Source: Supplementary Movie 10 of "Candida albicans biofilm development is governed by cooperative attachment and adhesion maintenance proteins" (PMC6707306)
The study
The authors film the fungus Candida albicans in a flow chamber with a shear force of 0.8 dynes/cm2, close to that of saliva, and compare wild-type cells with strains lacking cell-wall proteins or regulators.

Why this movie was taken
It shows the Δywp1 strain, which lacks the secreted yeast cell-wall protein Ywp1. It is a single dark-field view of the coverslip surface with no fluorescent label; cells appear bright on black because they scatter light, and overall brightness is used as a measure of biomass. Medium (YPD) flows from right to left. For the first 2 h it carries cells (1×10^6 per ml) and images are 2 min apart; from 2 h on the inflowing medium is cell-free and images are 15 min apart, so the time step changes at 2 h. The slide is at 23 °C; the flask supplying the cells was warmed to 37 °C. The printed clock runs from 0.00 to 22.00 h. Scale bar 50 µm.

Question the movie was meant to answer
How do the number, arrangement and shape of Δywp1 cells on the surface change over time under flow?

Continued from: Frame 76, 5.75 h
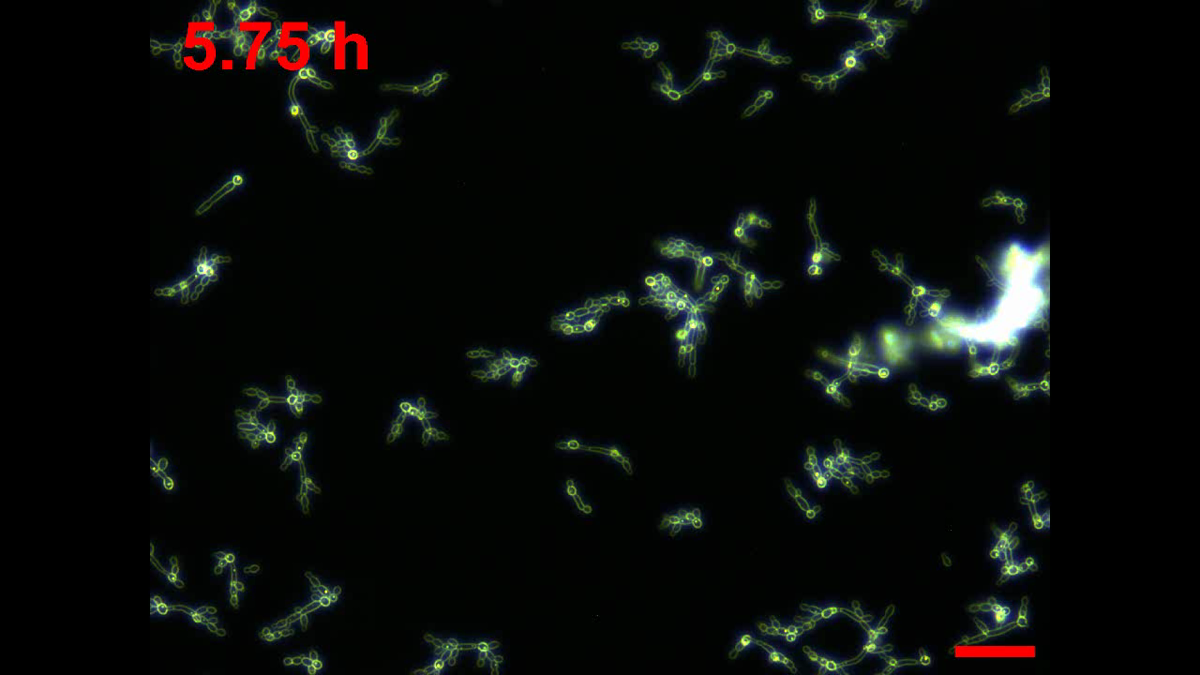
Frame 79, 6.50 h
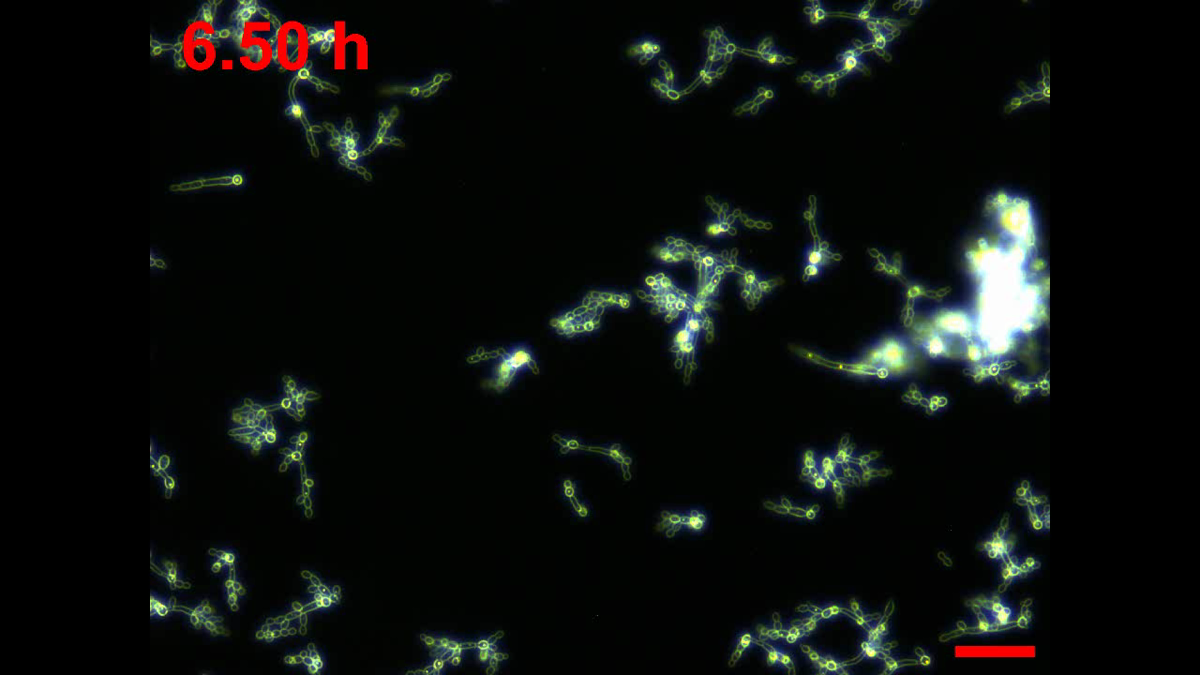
Δywp1 cells lose more attached pieces while the big upstream aggregate enlarges. Losses cluster between 6.00 and 6.25 h: a mid-downstream cluster and a chain crossing the long filament both pivot by 6.00 h, then vanish. Pivoting suggests they hung by one or a few remaining bonds before shear freed them. A downstream cluster leaves later without visible warning. The aggregate broadens abruptly by 6.25 h, faster than growth allows, so it probably caught shed material or unfolded; its glare inflates apparent biomass.

Some cells pivot but hold. Two tubes swing toward the flow direction while their yeast bodies stay fixed, so here the mother cell is the anchor, unlike the tube-first attachment inferred early on.

Hypha-like growth also persists at 23 °C: the isolated downstream tube lengthens in every step, by about 10 µm in all (0.2 µm/min). The long filament beside the aggregate also extends, though its blurred, probably raised tip makes the rate uncertain. Most other chains keep budding.

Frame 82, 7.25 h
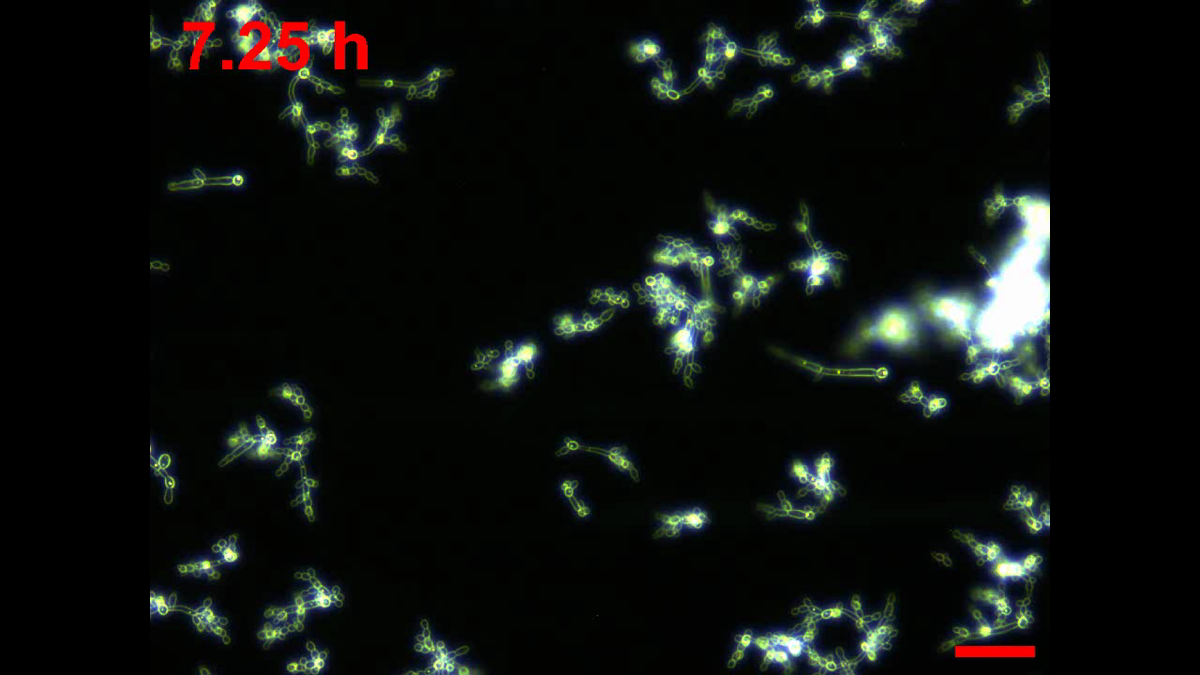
Δywp1 cells keep growing at their anchored sites while shear rearranges and removes the looser parts of clusters. The branched chain beside the upstream aggregate swings and blurs by 6.75 h and is gone by 7.00 h, repeating the pivot-then-release pattern. A downstream cluster unfolds by 7.00 h, then loses its projecting arm. Another cluster loses its spread upstream branches by 6.75 h; because it also becomes compact and brighter, some may have folded over it. The aggregate narrows and uncovers cells on its flank, so its bulk fluctuates with shear rather than growing steadily. One chain above it thickens within 15 minutes, probably by capture.

The long filament's tip advances steadily by about 13 µm (0.3 µm/min) while its mother cell stays fixed, so hyphal growth remains possible at 23 °C, although the tip is still out of focus. The isolated downstream tube, by contrast, nearly stops elongating, staying at about 43–45 µm, while a side bud visible by 6.75 h enlarges near its middle; it is probably redirecting growth from its tip to branching or yeast-like budding.

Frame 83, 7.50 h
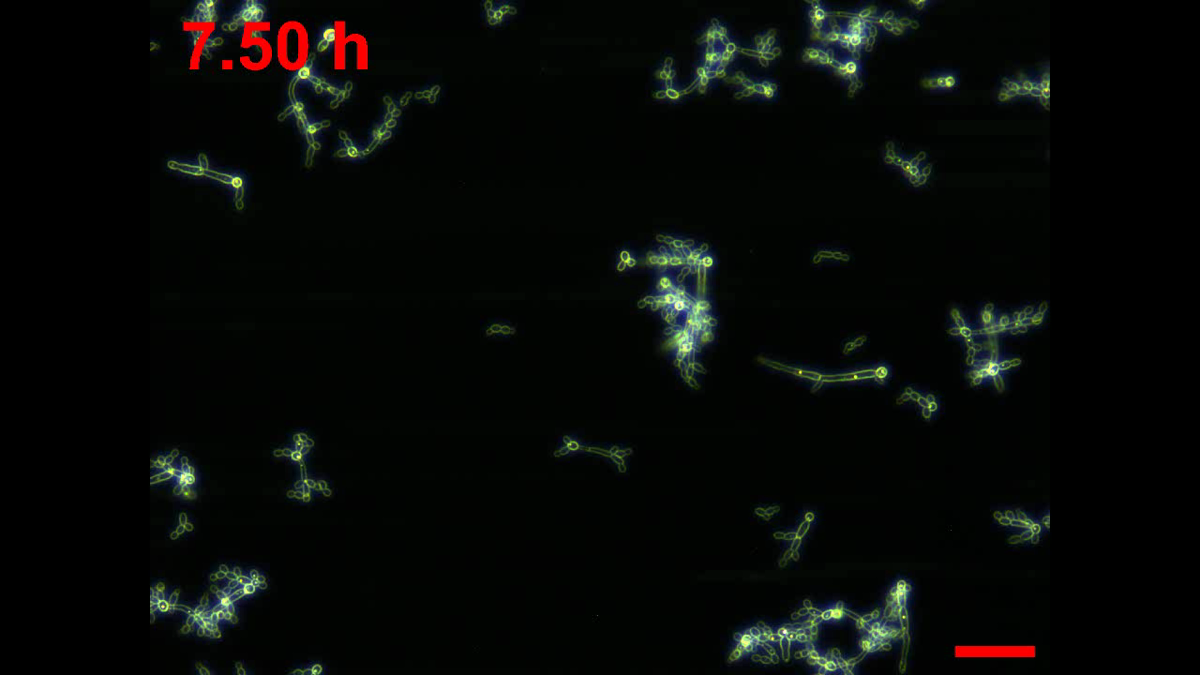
Shear strips Δywp1 biomass across the whole field, the largest loss so far. Within 15 minutes the raised upstream aggregate goes, as do several mid-field clusters, much of the cluster group at the lower upstream edge and several downstream clumps. This resembles the 5.25–5.50 h turnover, so a brief flow disturbance or passing debris again seems likelier than regulated dispersal, though neither is tested.

The survivors are mostly flat, budded chains. A round mother cell beneath the lost aggregate stays put with its branches, supporting the view that the aggregate overlay a better-anchored layer. Below mid-field, another mother holds while its tube swings across the flow, freed from its neighbouring clump.

Short chains of oval cells now sit on formerly bare glass, probably resettled fragments. The long filament's tip reaches about 8 µm farther, but its sharper focus suggests that part of this is a raised tip lying flatter. A short two-cell branch on the isolated downstream tube's mother appears too fast for budding, so it was probably captured or swung into view.

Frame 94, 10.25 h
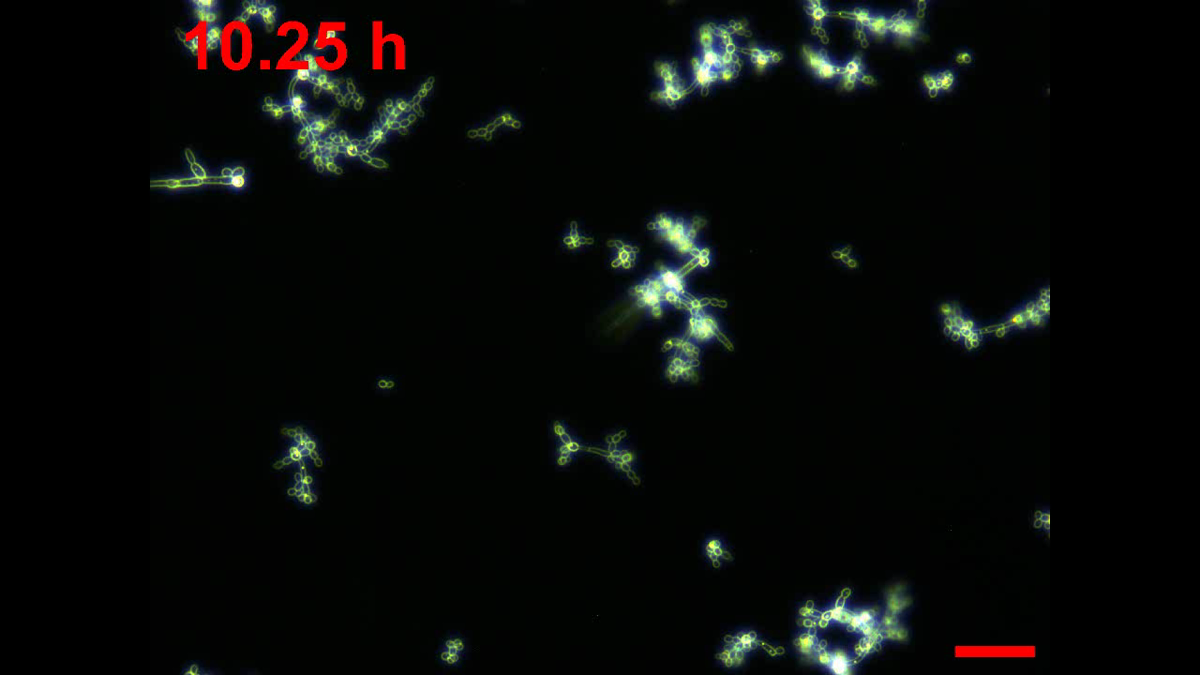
Δywp1 cells bud in place and gain biomass until 9.00 h, despite piecewise losses downstream and at the upper upstream edge, then lose another large fraction within 15 minutes. By 9.25 h the long filament and its mother, neighbouring short chains, the lower downstream cluster and several lower upstream groups are gone, although a ring-shaped cluster at the lower edge holds. This third near-synchronous loss again points to a flow disturbance or passing debris, and shows that mother-cell anchorage is not permanent. By 9.50 h the upstream-edge cluster has also lost its lower half.

Survivors thicken through oval, yeast-like buds. The isolated two-ended chain below mid-field roughly doubles its cells while its connecting tube barely lengthens, and two downstream chains near the upper edge fill the gap between them. Hyphal growth persists locally: before leaving, the long filament gains about 10 µm, and the isolated downstream tube grows beyond the field, so its earlier pause was not a lasting switch to budding.

The mid-field clump folds and trails blurred, raised filaments downstream, probably poorly anchored. Small groups resettle nearby, replacing little of the loss.

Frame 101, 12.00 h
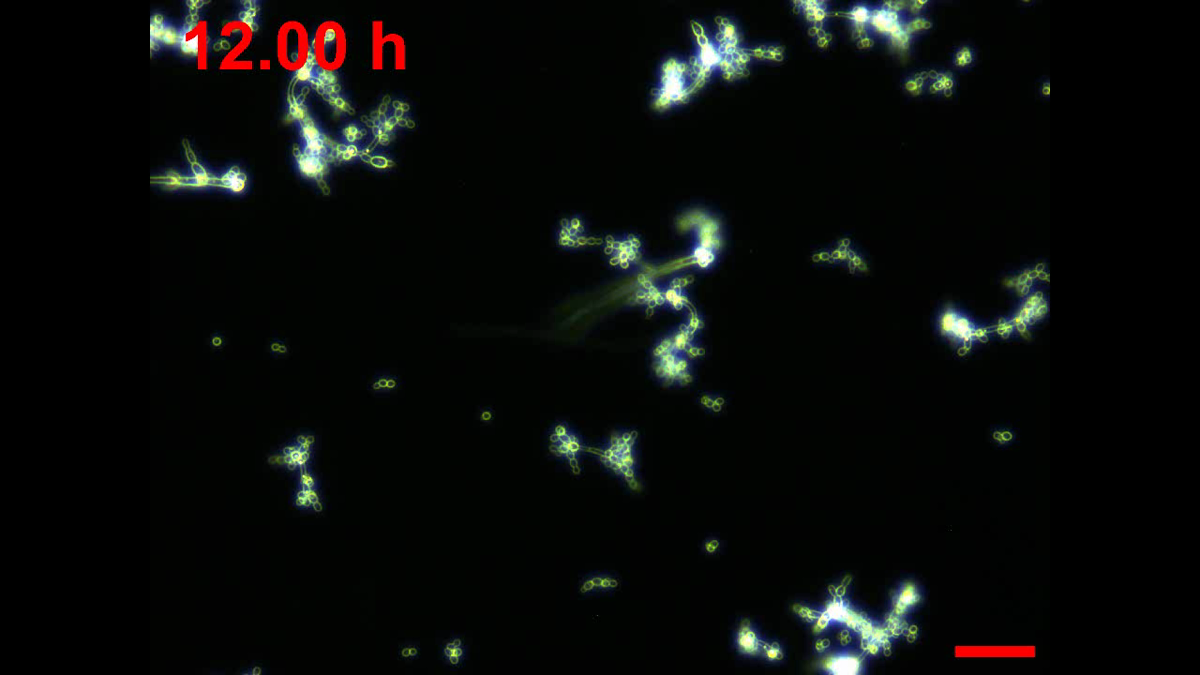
Δywp1 cells gain mainly by budding in place, with no fourth field-wide loss. A free-standing group upstream of mid-field grows from about four to eight or nine cells without moving, and two groups just downstream of the mid-field clump also roughly double. The two-ended chain fills out at its upstream end. Oval cells branching at constricted junctions fit yeast-like budding.

Shear still removes poorly held parts. A chain beside the upper upstream cluster leaves by 11.00 h, and another slides about 30 µm onto a downstream cluster by 10.50 h before leaving by 11.50 h. The mid-field clump unfolds from 10.75 h and loses its bulk by 11.50 h. One mother cell remains as a tether, trailing raised, blurred filaments that reach roughly 150 µm downstream by 12.00 h. This length points to hyphae, though exposure and growth cannot be separated.

Single yeast, doublets and short chains settle on bare glass, probably released upstream; the earliest two singles show no clear bud after over an hour.

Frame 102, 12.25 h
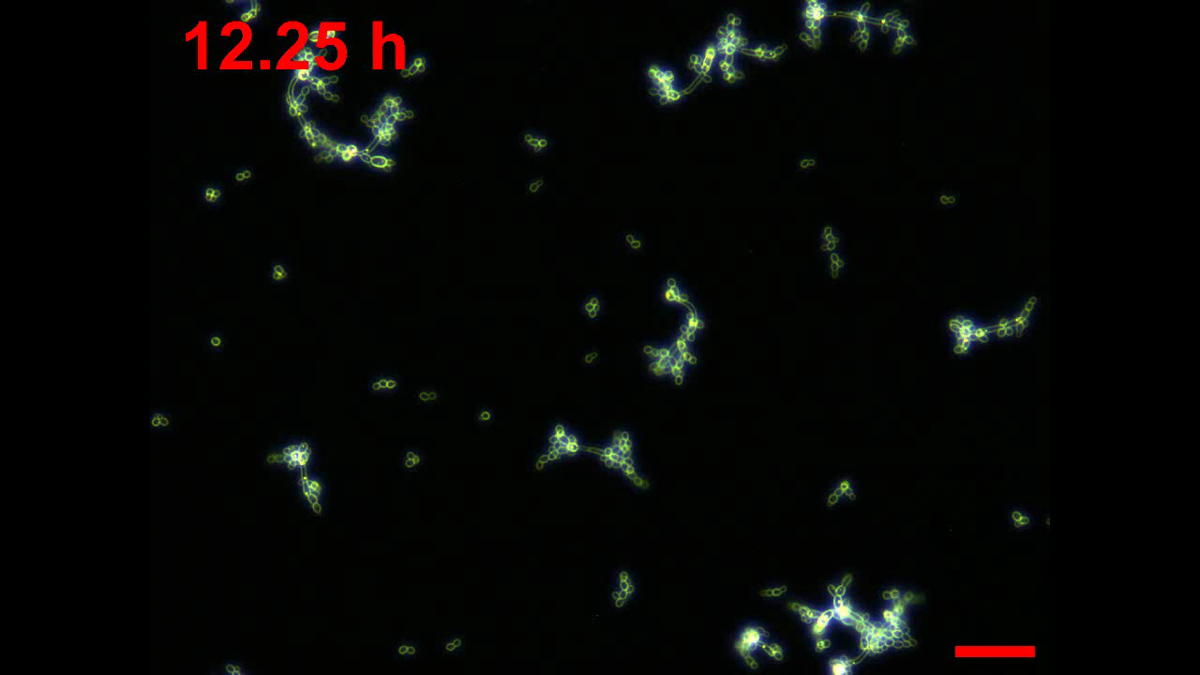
Δywp1 cells go through a fourth near-synchronous turnover, losing tall biomass while many small fragments settle. Within 15 minutes the tethered mother and its long trailing filaments go, as do the two budded groups beside them, the hypha-bearing group at the downstream edge, and raised, glaring cells from most clusters. What remains is largely flat, sharply resolved chains around persistent tubes, including the two-ended chain. Several low, small groups also leave, so drag on tall clumps is not the whole explanation; the repeated episodes again suggest flow pulses or passing debris, though dispersal remains untested.

About 20 doublets and short chains of oval cells appear on bare glass, far too fast for budding and probably shed upstream. Separate bodies therefore increase while biomass falls, the largest resettlement since seeding stopped. Two short chains replace the free-standing group upstream of mid-field, either its fragments or new arrivals. The newcomers are yeast-like without long tubes, so yeast-form Δywp1 cells can recolonise under flow.

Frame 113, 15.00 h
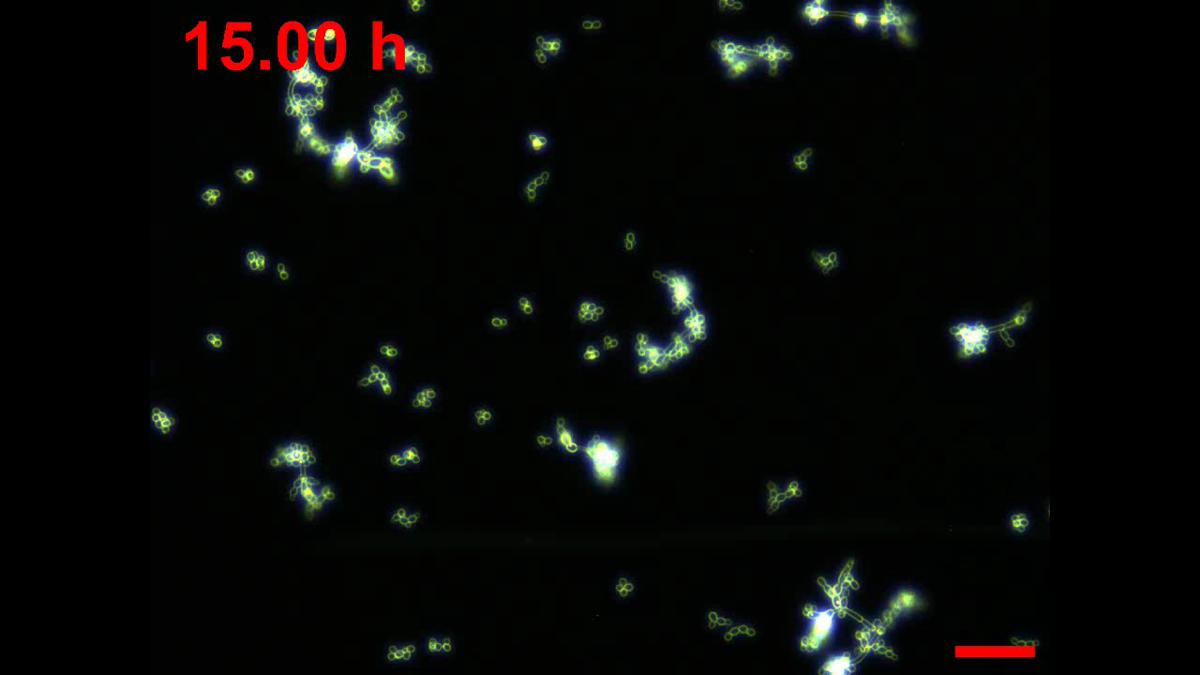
Resettled Δywp1 yeast now build small colonies by budding in place, supporting the view that yeast-form cells can recolonise under flow. Many newcomers keep their positions and roughly double: a downstream-edge group grows from three to about eight cells, and two single yeast become a doublet and a small group. None extends a long tube, so yeast-like division probably prevails at 23 °C. A few new doublets and chains also settle, probably shed upstream.

Losses are staggered, not field-wide. The upper cluster loses its downstream half between 12.75 and 13.00 h and a further piece by 13.75 h, a lower-edge clump leaves by 13.50 h, and an elongated group shrinks to a doublet by 14.00 h, which then buds again. One short chain flips by 13.25 h, its raised end swinging about 30 µm downstream while its tail end hardly moves, then sheds its raised cells and pivots again yet holds.

Older clusters thicken above the focal plane. The two-ended chain loses most of its downstream end by 14.50 h while its upstream end becomes a raised, glaring mass, probably by folding plus budding; that brightness overstates growth.

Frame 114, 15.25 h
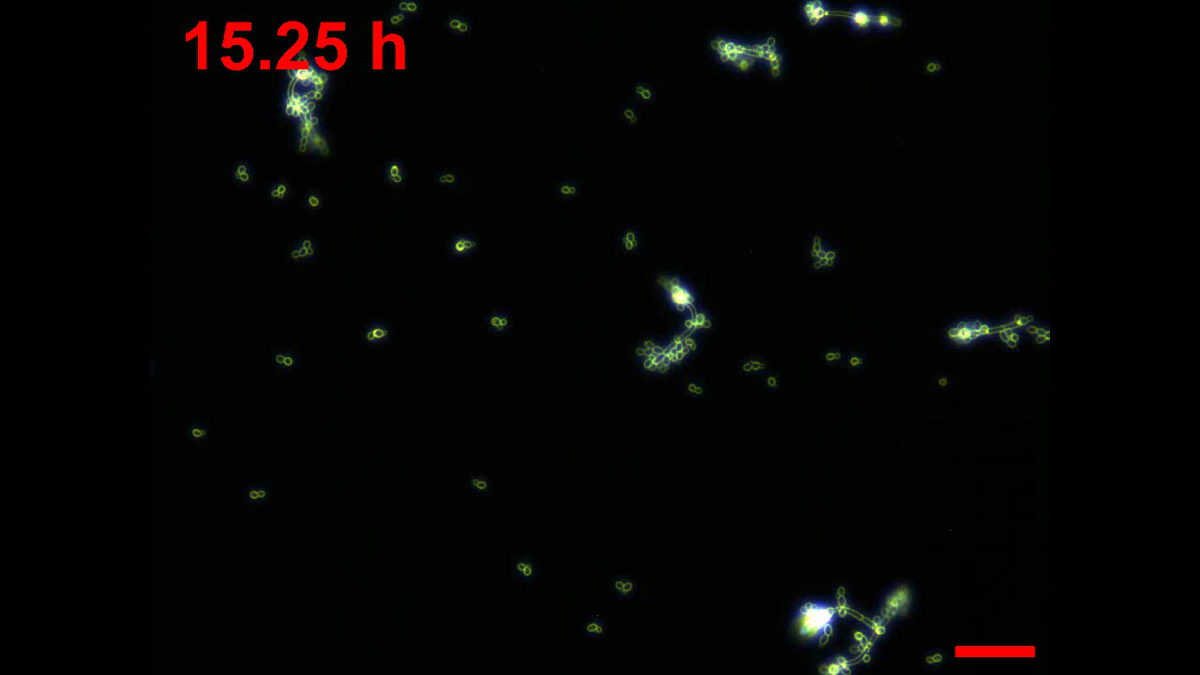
Δywp1 cells undergo a fifth near-synchronous turnover, and most of the yeast colonies that had been budding in place are lost. Within 15 minutes the eight-cell downstream-edge group and nearly all small groups below mid-field leave, along with the two-ended chain, the lower downstream cluster and half of the upper downstream cluster. About two-thirds of the covered area is cleared, so several hours of budding on the glass had not made these colonies firmly attached.

Most of what remains of the larger clusters is built around long tubes, trimmed of raised cells; tubes probably add contact with the glass, but the two-ended chain's loss shows this is not sufficient. A few small bodies hold too, including two doublets that now carry a third cell, probably a bud.

About 25 singles, doublets and short chains newly occupy bare glass, probably shed upstream, so capture roughly sustains cell-group number while biomass falls. Because low and tall groups leave together again, a passing bubble or flow pulse seems likelier than dispersal.

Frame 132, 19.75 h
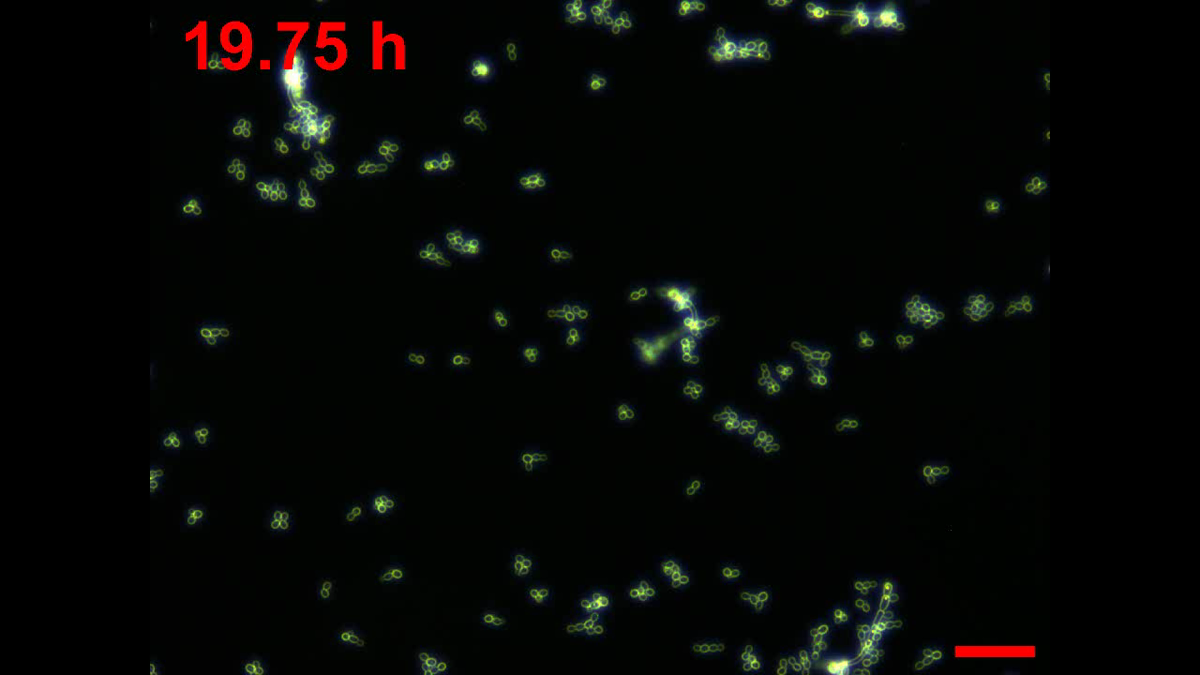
Δywp1 yeast now recolonise the surface faster than shear clears it, so separate bodies roughly double to about 80. Another turnover comes first: between 16.25 and 16.75 h the upstream-edge cluster, the raised mass on the lower upstream cluster and many small groups leave, while about 35 singles, doublets and short chains settle, probably shed upstream. A milder exchange by 18.25 h removes more groups downstream and adds doublets along the lower margin. Capture therefore now raises group number rather than merely sustaining it.

Many newcomers upstream of mid-field then stay put and bud. Two small groups near the upstream edge grow from about four and five cells to roughly eleven and thirteen in 3 h, a doubling time near 2 h, whereas one single only becomes a doublet. Daughters remain together as flat, mostly oval-celled rosettes, with a few elongated cells but no long new tubes, so yeast-form budding dominates.

The mid-field clump sheds bulk by 18.25 h; its remaining downstream end lifts and blurs, probably poorly anchored.

